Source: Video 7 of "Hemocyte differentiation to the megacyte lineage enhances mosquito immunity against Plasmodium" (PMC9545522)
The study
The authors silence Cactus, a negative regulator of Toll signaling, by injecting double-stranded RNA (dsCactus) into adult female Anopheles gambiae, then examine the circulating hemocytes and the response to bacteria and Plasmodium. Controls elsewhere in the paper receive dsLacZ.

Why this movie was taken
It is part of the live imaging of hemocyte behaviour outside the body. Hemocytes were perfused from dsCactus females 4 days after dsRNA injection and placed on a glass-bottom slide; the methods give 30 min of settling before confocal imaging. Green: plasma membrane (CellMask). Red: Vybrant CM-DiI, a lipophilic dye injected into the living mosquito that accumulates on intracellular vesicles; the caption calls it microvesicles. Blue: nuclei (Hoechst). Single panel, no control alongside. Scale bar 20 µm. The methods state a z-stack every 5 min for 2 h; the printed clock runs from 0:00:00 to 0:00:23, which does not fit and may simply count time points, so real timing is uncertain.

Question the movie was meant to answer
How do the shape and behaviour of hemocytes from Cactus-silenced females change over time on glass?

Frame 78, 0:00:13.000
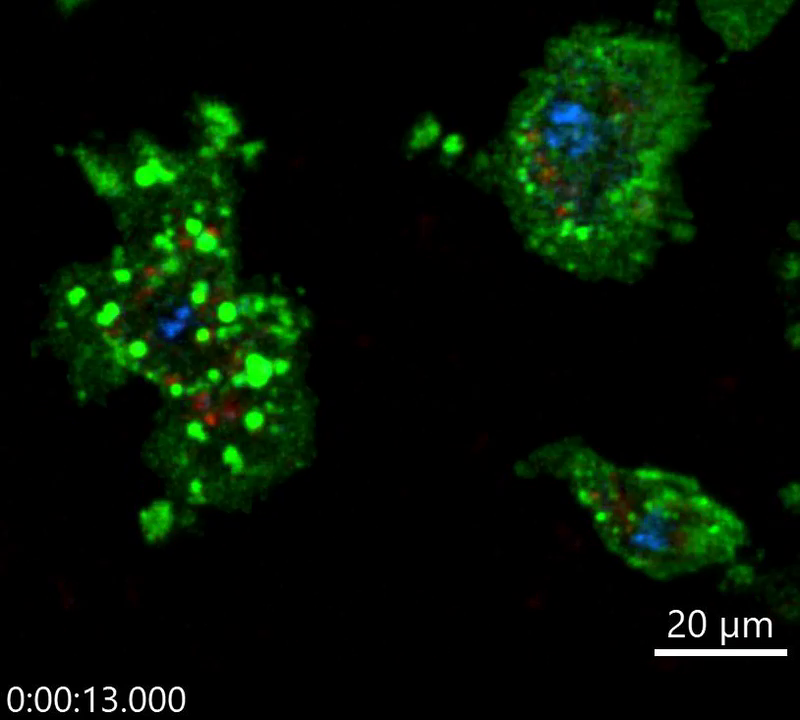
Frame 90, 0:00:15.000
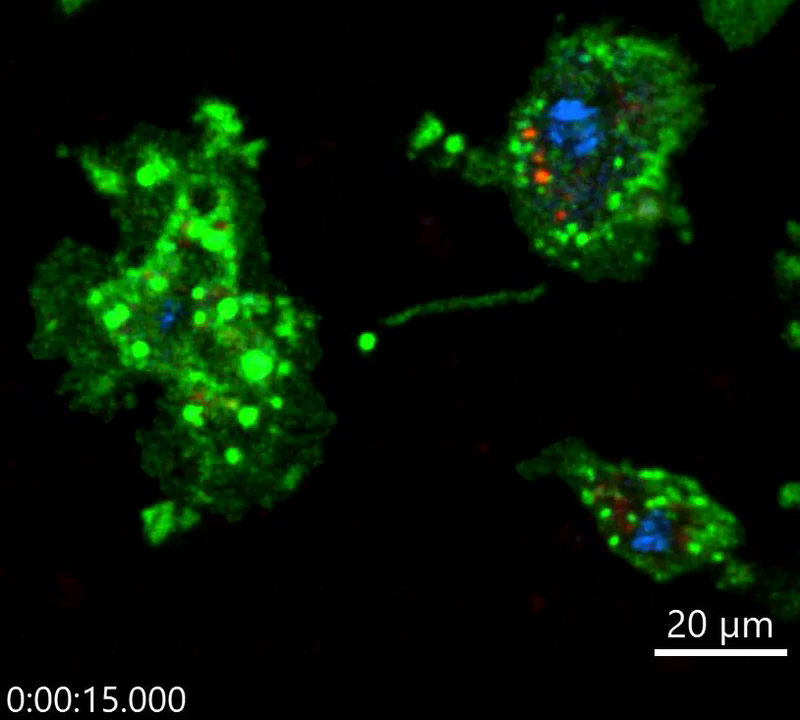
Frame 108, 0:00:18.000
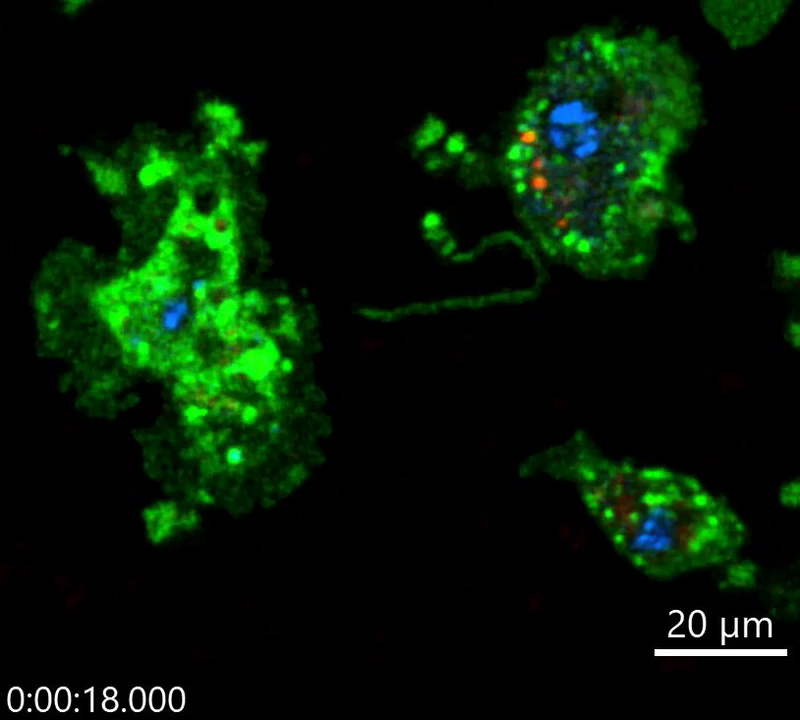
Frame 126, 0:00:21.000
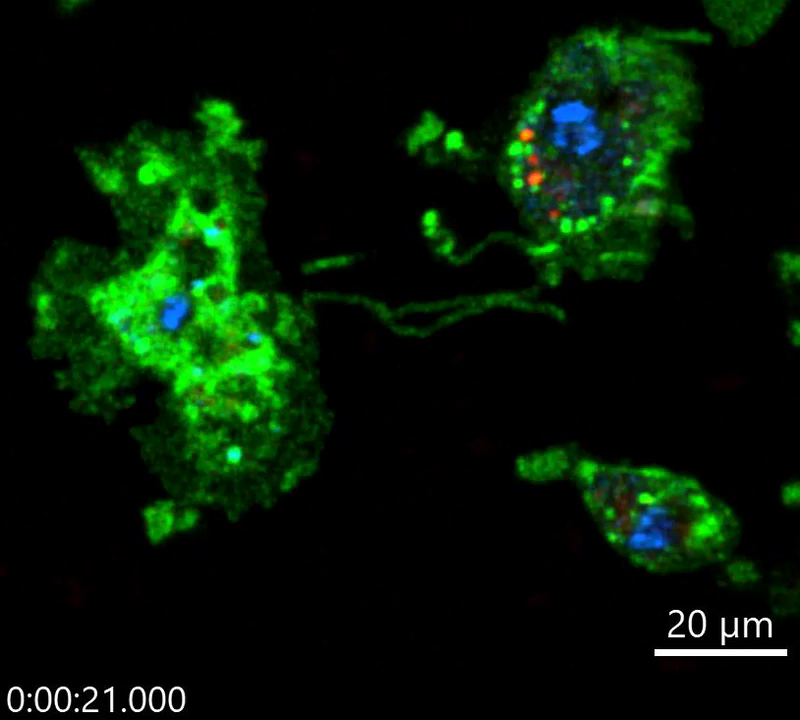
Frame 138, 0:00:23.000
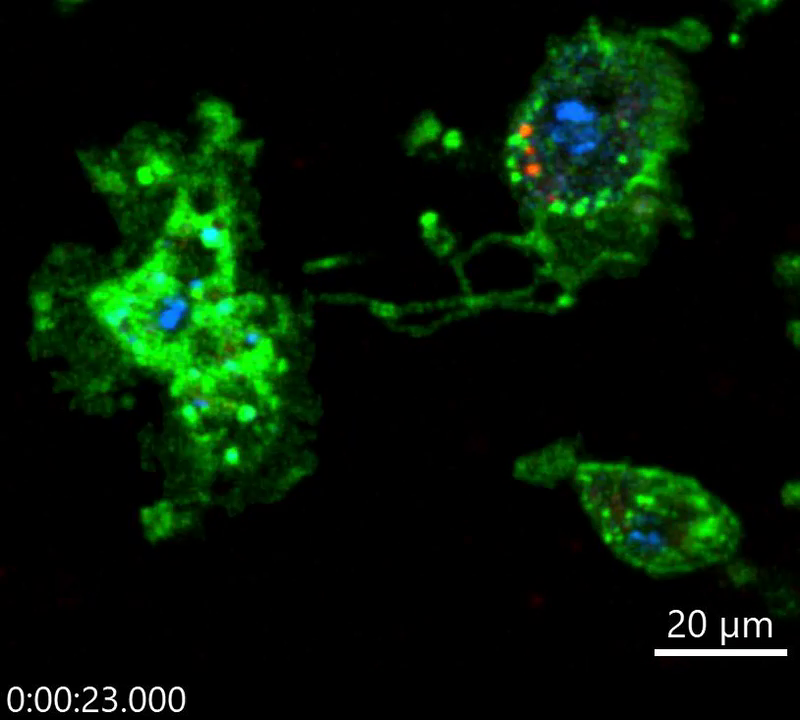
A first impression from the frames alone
Long flexible filaments, beads and short rods appear late and form a branched network between two hemocytes. Seen: a bead pair appears at clock 14 and a strand about 24 µm long beside a bead at clock 15. The strand bends along the roundish cell by clock 17, a second long strand appears within one time point at clock 19, and branches meet by clocks 22-23. Separate straight rods appear near both granulocytes from clock 19. The filaments have CellMask but no clear Hoechst. Known: long membrane tubes connect some immune cells, and culture contaminants can form chains. Inference: membrane tubes drawn between or shed from hemocytes, growing filamentous microbes, or foreign fibres settling into the plane all remain possible. The increasing number of rods favours microbes; bending, nodes and apparent branching favour membrane. A real intercellular tube network starting one or two time points after the neighbour collapses would be unusual; bacteria would instead make this an unplanned challenge.

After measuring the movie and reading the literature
Late membrane strands link two mosquito blood cells
In one movie, probably more than an hour into imaging, membrane-stained strands appear between two mosquito blood cells, join into a small net and then stop lengthening; the authors already call them long thin filopodia, and their behaviour fits cell membrane better than growing microbes, though no stain proves it.

The decisive tests cannot be run here: no cytoskeletal or bacterial label, z-stack, dye-continuity test or matched control movie. What follows rests on one cell pair in one movie, and 0 of 4 other movies opened show the same thing.

The strands are real. The file has 24 images, each repeated six times, probably 5 min apart. The gap has no strand through time point 14; 27 µm is present at 15, about 73 µm at 19, and length is then flat. If the interval is right, onset is near 75 min.

The first reader left membrane, microbes and fibres open. Membrane fits best, about 70%. Width is near that of plainly cellular arms and dye ratios are near those of the thin cell edges. Ends retract, swing and join, and the roundish cell's edge spreads into the strand bases. The same cell makes one rod-like protrusion that swells into a bulb. If a microbe chain were growing along its length with ends held, even a two-hour doubling should have deepened the bow by about 10 pixels; it did not deepen. The one rod shows no lasting growth or division.

Several measurements go the other way. The first strand touches neither cell in the displayed plane, and both cells are joined in only 3 of 9 strand-bearing images. Beads vanish and return over faint red spots present from near the start, so objects enter and leave the plane. The early rise alone would suit a 15-min doubling. Rods are brighter than strands, and strand red/green is above the lamella measured alongside. Low Hoechst on strands is weak evidence, as no stained microbe is present for comparison. Settling debris therefore keeps about 10%, and bacteria about 10%.

The large cell's nuclear signal nearly vanishes just before onset, then largely returns. This is one coincidence; cause is untested. Which cell made the strands is inferred.

The paper reports the core event: some dsCactus megacytes 'projected long thin filopodia toward other megacytes (Video 7)', not seen in controls. No figure opened shows it. The two in vitro comparison movies opened, Videos 1 and 3, last an hour, shorter than the delay here, and do not name a dsLacZ treatment; those movies cannot verify the control difference, though the authors may hold longer ones. Video 3 has one short projection.

Tubes between insect cells (PMC4891776) and sticky granulocyte hairs in culture (PMC6889498) are known. What remains new is timing, plateau and detached arrival, from one event.

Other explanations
(1) Growing filamentous bacteria or chains, about 10%. For: rods and beads, initial rise equal to a 15-min doubling, apparent width about 1.4 µm, no antibiotic stated for the live-imaging medium in the passage read. Against: total length then stops rising; with ends held, even a 120-min doubling predicts about 10 px more bow in 20 min and none is seen (the ends were not proved to be held, so this is a strong hint only); rod length shows no trend; no regular septum spacing at this resolution. Mean blue on the strand is 2-3 against 144-158 in the nucleus, but no stained bacterium is available as a positive control, so lack of Hoechst is weak evidence. (2) Fungal hypha, about 3%: branching fits; appearance of 27 µm in one interval and end retraction do not. (3) Foreign fibre, sperm tail or debris settling, about 10%: fits the detached arrival and the blinking beads; A. gambiae sperm length is variable (abstract only, not opened). Against: ends extend, branch and merge with lamella; no Hoechst-positive head seen. (4) DNA trap from the large cell, about 4%: its Hoechst area drops from 2856 to 25 px between t12 and t14, so timing fits; against, strand blue is very low and the nuclear signal returns to 2237 px by t23. (5) Image artefact or splice, about 2%: images change evenly. A settled lifeless membrane shed by a hemocyte cannot be separated from a live protrusion here and is counted in the leading explanation.

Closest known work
Nearest: PMC9545522 (source, opened in passages): the same movie, described as long thin filopodia toward other megacytes. Left as new: only the timing, plateau, detached first appearance, and the mismatch in length of the deposited in vitro movies. PMC4891776 (opened in passages): Drosophila S2 and other cells joined by actin- and tubulin-containing nanotube-like structures, average 250 nm (n=12), non-adherent; differs in species, fixation, labels and viral setting. PMC6889498 (opened in passages): live cricket hemocyte cultures with E. coli or beads, granulocytes make 'amoeba-like hairs or extracellular traps' that gather cells; similar late strands, but challenged and bright-field. PMC8643984 (search result only, not opened): DNA traps from Galleria hemocytes. PMC8699444 (search result only, not opened): traps from D. suzukii hemocytes. PMC6997949 (not opened): review of tubes and cytonemes.

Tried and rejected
Exponential growth: early 15-min doubling, then plateau. Bow growth test: flat; predictions for 15, 30, 60, 120-min doubling were 96, 64, 48, 40 px from 30 px. Septum periodicity: no stable period, though grain in the movie limits this. Rigid motion: mid-strand shifts near zero except x jumps (-5.3, +6.3 px) shared by static debris, i.e. drift; the rod's phase-correlation values were noisy and not used. Hoechst in strands: very low mean, with no bacterial positive control. Deposited in vitro movies as controls: too short. Dropped from my first report: any claim that the strands have the same dye content as lamella; they are only similar.

